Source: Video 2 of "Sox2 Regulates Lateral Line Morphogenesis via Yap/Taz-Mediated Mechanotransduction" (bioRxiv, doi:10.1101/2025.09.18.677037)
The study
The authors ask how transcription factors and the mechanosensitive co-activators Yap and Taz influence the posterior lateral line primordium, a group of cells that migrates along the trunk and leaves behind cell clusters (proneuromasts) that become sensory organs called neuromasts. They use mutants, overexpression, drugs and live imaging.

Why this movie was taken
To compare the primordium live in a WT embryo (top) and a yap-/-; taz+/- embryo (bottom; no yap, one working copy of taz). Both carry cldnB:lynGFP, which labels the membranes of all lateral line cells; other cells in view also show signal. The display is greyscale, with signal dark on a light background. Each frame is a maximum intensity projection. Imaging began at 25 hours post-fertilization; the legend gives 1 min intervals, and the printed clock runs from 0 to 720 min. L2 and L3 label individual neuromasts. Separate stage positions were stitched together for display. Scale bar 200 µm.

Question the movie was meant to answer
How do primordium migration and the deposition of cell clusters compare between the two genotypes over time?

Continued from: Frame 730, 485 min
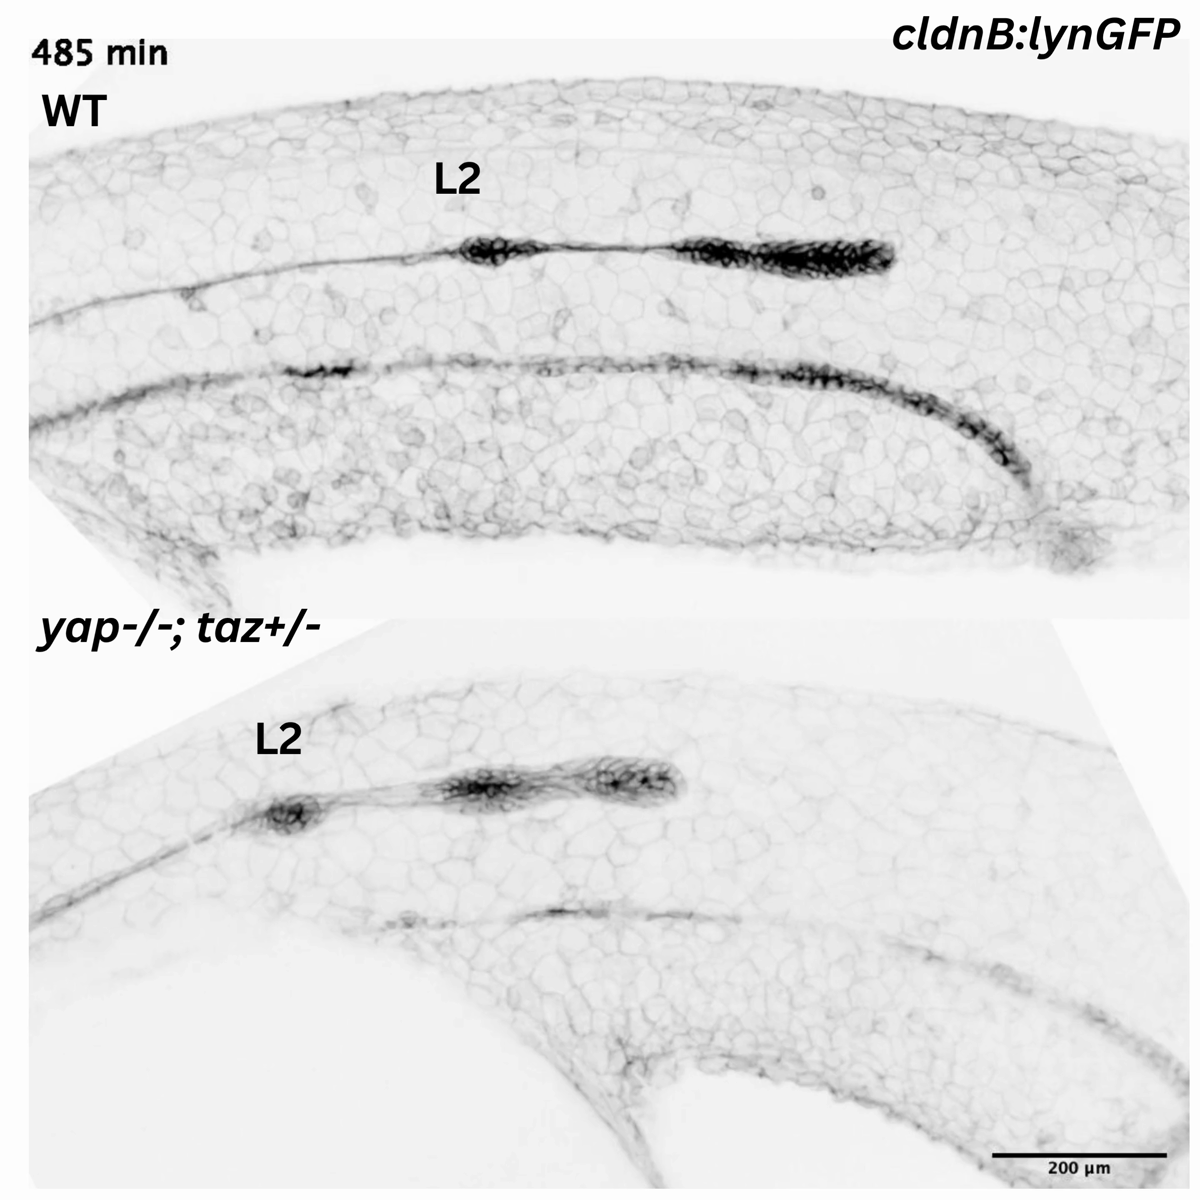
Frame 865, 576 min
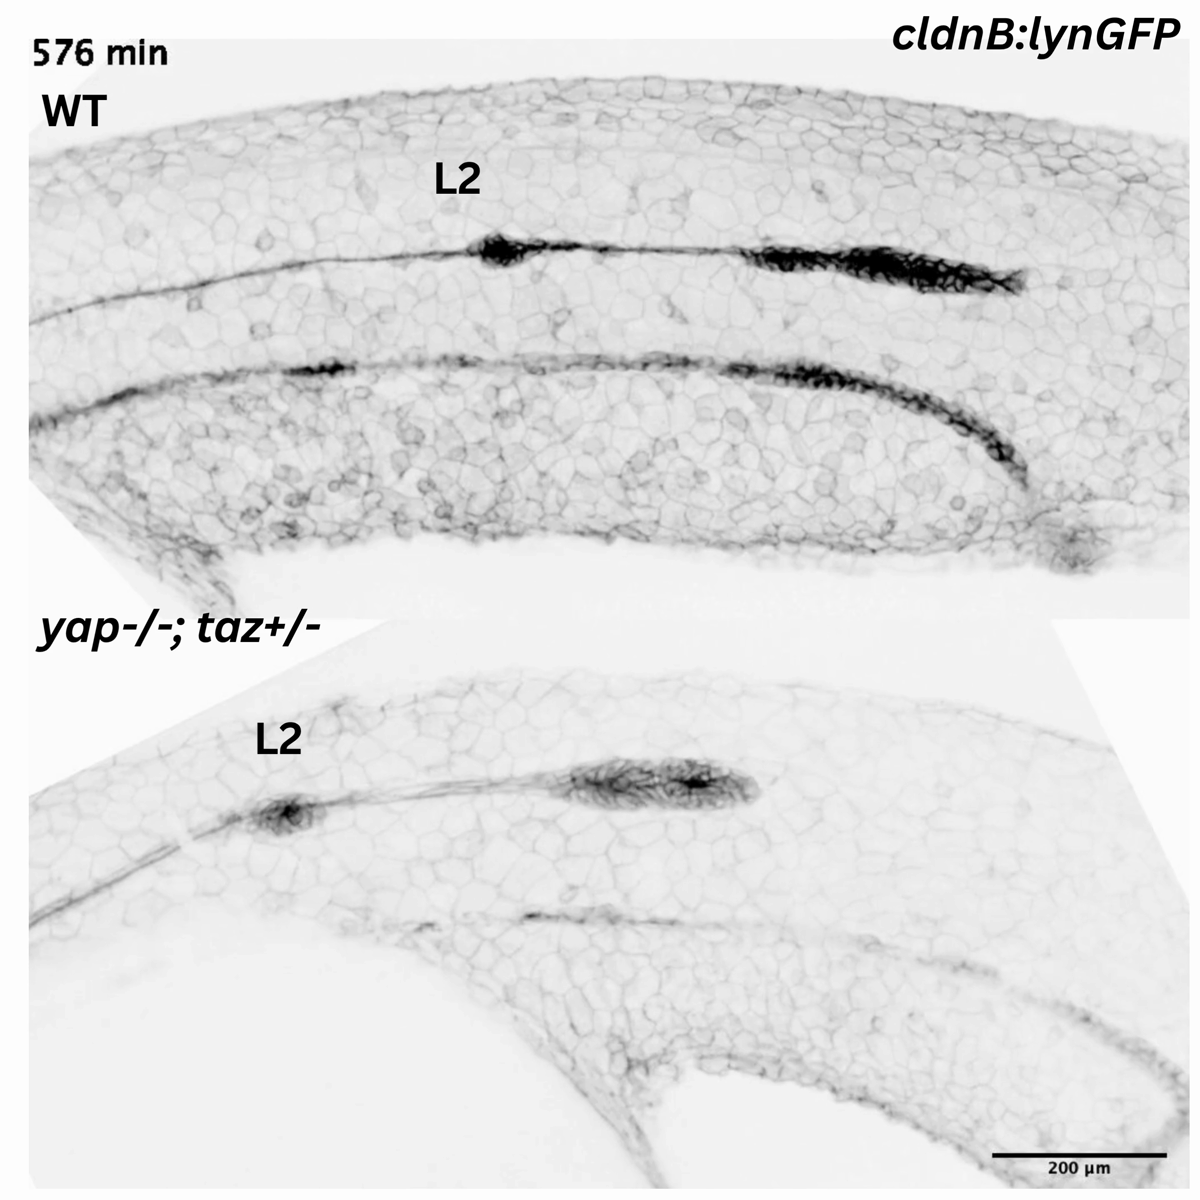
The mutant primordium closes up again instead of releasing the second cluster I predicted. Its front gains little for about 45 minutes and rounds around a compact membrane focus while the rear domain catches up. The waist fills in by about 530 min, and the two rosette foci approach from about 150 to about 95 µm, but a paler crease remains between them, so they crowd without fusing. The leaders then extend a tapered tip, and the front moves mainly between about 545 and 566 min before slowing and rounding again, for a net gain of about 85 µm. This repeats the earlier stall-and-stretch cycle, so front and rear are poorly coordinated here, possibly through unstable leader polarity or guidance. L2 stays anchored, and its fine tether lengthens to roughly 260 µm.

The WT front shows a milder version: it holds a blunt end for about 15 minutes, then tapers and crawls about 150 µm, to near the end of the yolk extension, while its rear gains only about 80 µm. Brief leader pauses are therefore not unique to the mutant, but here they are shorter. The body stretches to roughly 325 µm with a trailing shoulder, probably the next proneuromast, still attached. L2 tightens into a compact knot and drifts perhaps 10 µm, so its deposition is nearly complete. The mutant's recent speed advantage has reversed.

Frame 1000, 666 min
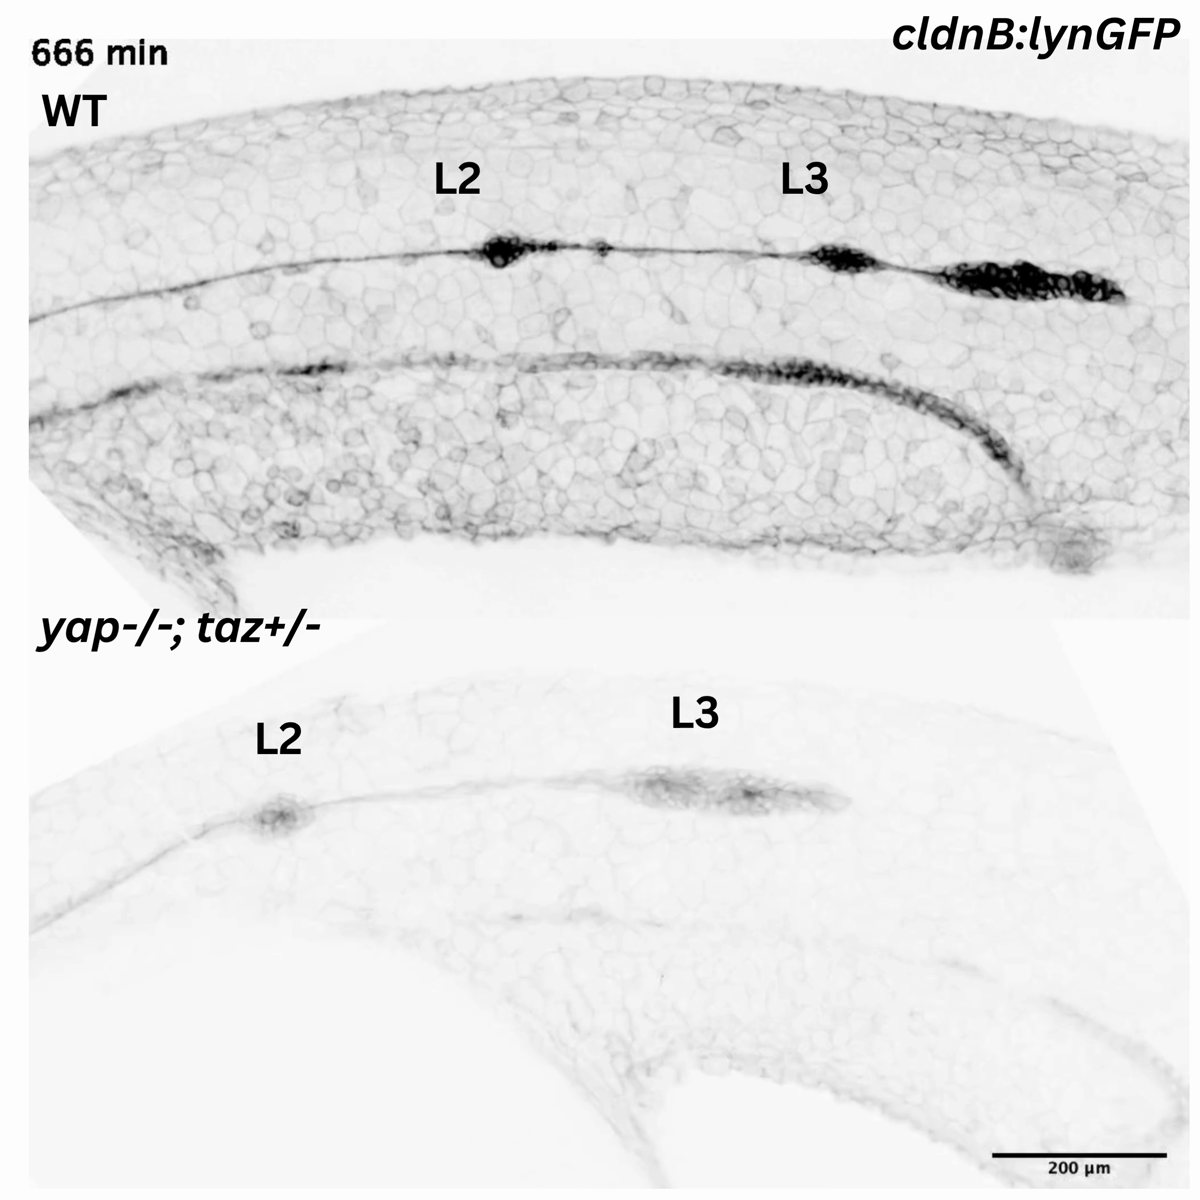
The WT primordium deposits L3 by repeating the differential-speed step. Its leading cells crawl about 120 µm, past the end of the yolk extension, while the trailing shoulder slows to roughly 0.4 µm/min over the last 45 minutes and tightens into a compact cluster. A thin neck about 75 µm long still ties L3 to the leaders, and L2 is now essentially anchored about 390 µm behind. Having given up L3, the leading body shortens to about 210 µm; a few probable interneuromast cells remain beaded along the strand.

The mutant primordium repeats its stall-and-stretch cycle. Its front gains only about 20 µm in the first hour while the rear keeps coming and compacts it, then a tapered tip surges roughly 80 to 90 µm in 30 minutes. This recurrence strengthens the case for unstable leader advance, not uniformly slow crawling. The rear focus, now labelled L3, stays broadly joined to the forward one, so it is designated but not deposited, already some 440 µm from L2.

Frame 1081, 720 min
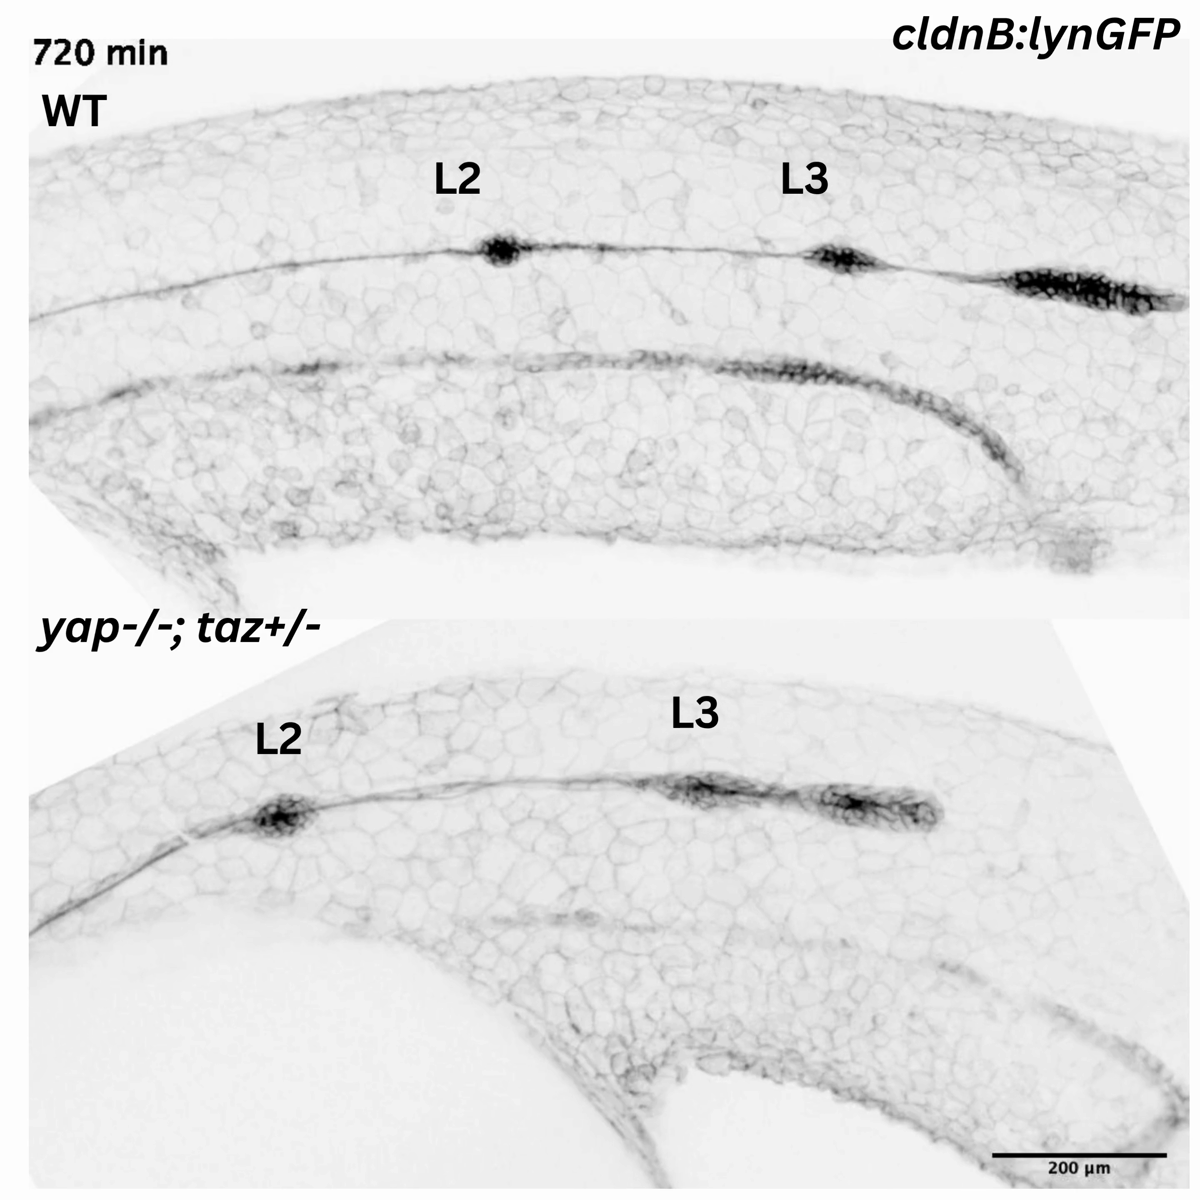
The mutant primordium is now separating L3 by the same differential-speed step, but has not finished. Its front crawls steadily for about 100 µm (nearly 2 µm/min) with no stall, and the forward rosette focus keeps pace, while L3 gains only about 40 µm. The cells between are drawn into a clear waist, leaving a compact leading group about 155 µm long. The stall-and-stretch cycle is therefore intermittent rather than obligatory.

In WT, L2 and L3 are anchored while the leaders gain at least 70 µm, reaching the edge of the view; their neck to L3 stretches to about 130 µm. L2 rounds up, consistent with epithelial compaction.

Reduced Yap/Taz thus leaves crawling, apparent rosette assembly and deposition possible in this embryo, but the early stall and later hesitations delay progress. Its clusters lie farther forward than their WT counterparts and farther apart, roughly 480 versus 390 µm, with L3 still drifting. Slower cell supply may contribute, but that needs cell counts and more embryos.

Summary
The posterior lateral line primordium crawls tailward as a cohesive group. Its trailing cells organize into apparent rosettes, slow down and are left behind as proneuromasts while the leaders keep moving. In WT, the front advanced at least 1,100 µm in 720 min, about 1.5 µm/min, with short slowdowns: it crept with a blunt end from about 170 to 220 min and paused again near 490 min. L2 necked off by 277 min, drifted tailward as its tether lengthened, and had nearly stopped by 576 min. L3 followed by 666 min, and both tightened into compact knots.

The yap-/-; taz+/- primordium first advanced, but its leaders veered dorsally and it stalled from about 110 to 315 min. Trailing cells kept coming, rounding the mass and pressing two rosette foci from about 65 to 30 µm apart. A narrow tongue then broke the stall, the foci separated again, and a third appeared by 413 min. L2 separated between 434 and 484 min, and the leaders then repeated milder stall-and-stretch episodes. L3 was still separating at 720 min. From other work, Cxcl12a guidance, Wnt-supported growth and Fgf-driven rosette assembly probably underlie these steps, but lynGFP shows membranes only.

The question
The movie answers this partly. Both primordia migrate and deposit clusters by the same differential-speed process, but the mutant's progress is delayed and uneven. Its front advanced about 840 µm against at least 1,100 µm in WT (0 and 720 min). Its lag rose from about 40 µm at the start to about 425 µm near 340 min, fell to about 255 µm by 480–500 min as the mutant outran WT, then widened again to about 385 µm near 640 min before narrowing. Mutant L2 formed later and farther forward, over the yolk ball (413, 484 min). At 720 min L2 and L3 were about 490 µm apart, against 390 µm in WT, and mutant L3 was still attached by a broad neck. With one embryo each, no cell counts and L1 out of view, penetrance and cause remain open. In published work, maternal-zygotic yap1 mutants had 15 to 27% fewer primordium cells yet a normal neuromast number [PMC4596637], whereas yap1 knockdown elsewhere reduced both [PMC5812253].

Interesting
First, the mutant front repeatedly stalled, rounded, then surged through a narrow tip (110–368, 485–566 and 566–666 min), and its rosettes crowded and re-spaced with each change. Experimentally slowed leaders compress the primordium and bring rosettes together, and similar changes sometimes occur in controls [PMC13405218]. WT here pulsed too, but its front ran below 0.5 µm/min in about 5% of 20-min windows, against 44% in the mutant. Unstable leader polarity, traction or guidance could explain this. The pattern is clear here; its cause and generality are not. More embryos with leader actin and Cxcl12a-gradient reporters, plus mosaic rescue of leaders, would test it.

Second, mutant L2 was left almost where its cells had been parked during the stall, whereas WT L2 drifted tailward for hours. Its slight rearward settling is not peculiar to the mutant: L2 in the WT embryo of the study's sox2 movie also slipped back, about 25 µm, after drifting. Low tether tension while the leaders were stalled could explain the missing drift, as could stronger adhesion. Laser-cutting the tether and measuring recoil would help.

Third, the wider mutant spacing should not be read as a Yap/Taz effect. In that other WT embryo, L2 and L3 ended about 560 µm apart, so 490 µm falls between two WT values. Nuclear labelling, EdU and cell counts before and after each deposition, in many embryos, would show whether cell supply changes spacing.

Fourth, pronephric duct cells moved headward in both embryos, up to 90 to 100 µm over 720 min, while skin shifted less than 20 µm. This fits the known headward collective migration of kidney tubule cells, which depends on fluid flow [PMC3399848]. Reduced Yap/Taz therefore did not block collective migration generally here, which makes a primordium-specific coordination fault more plausible.

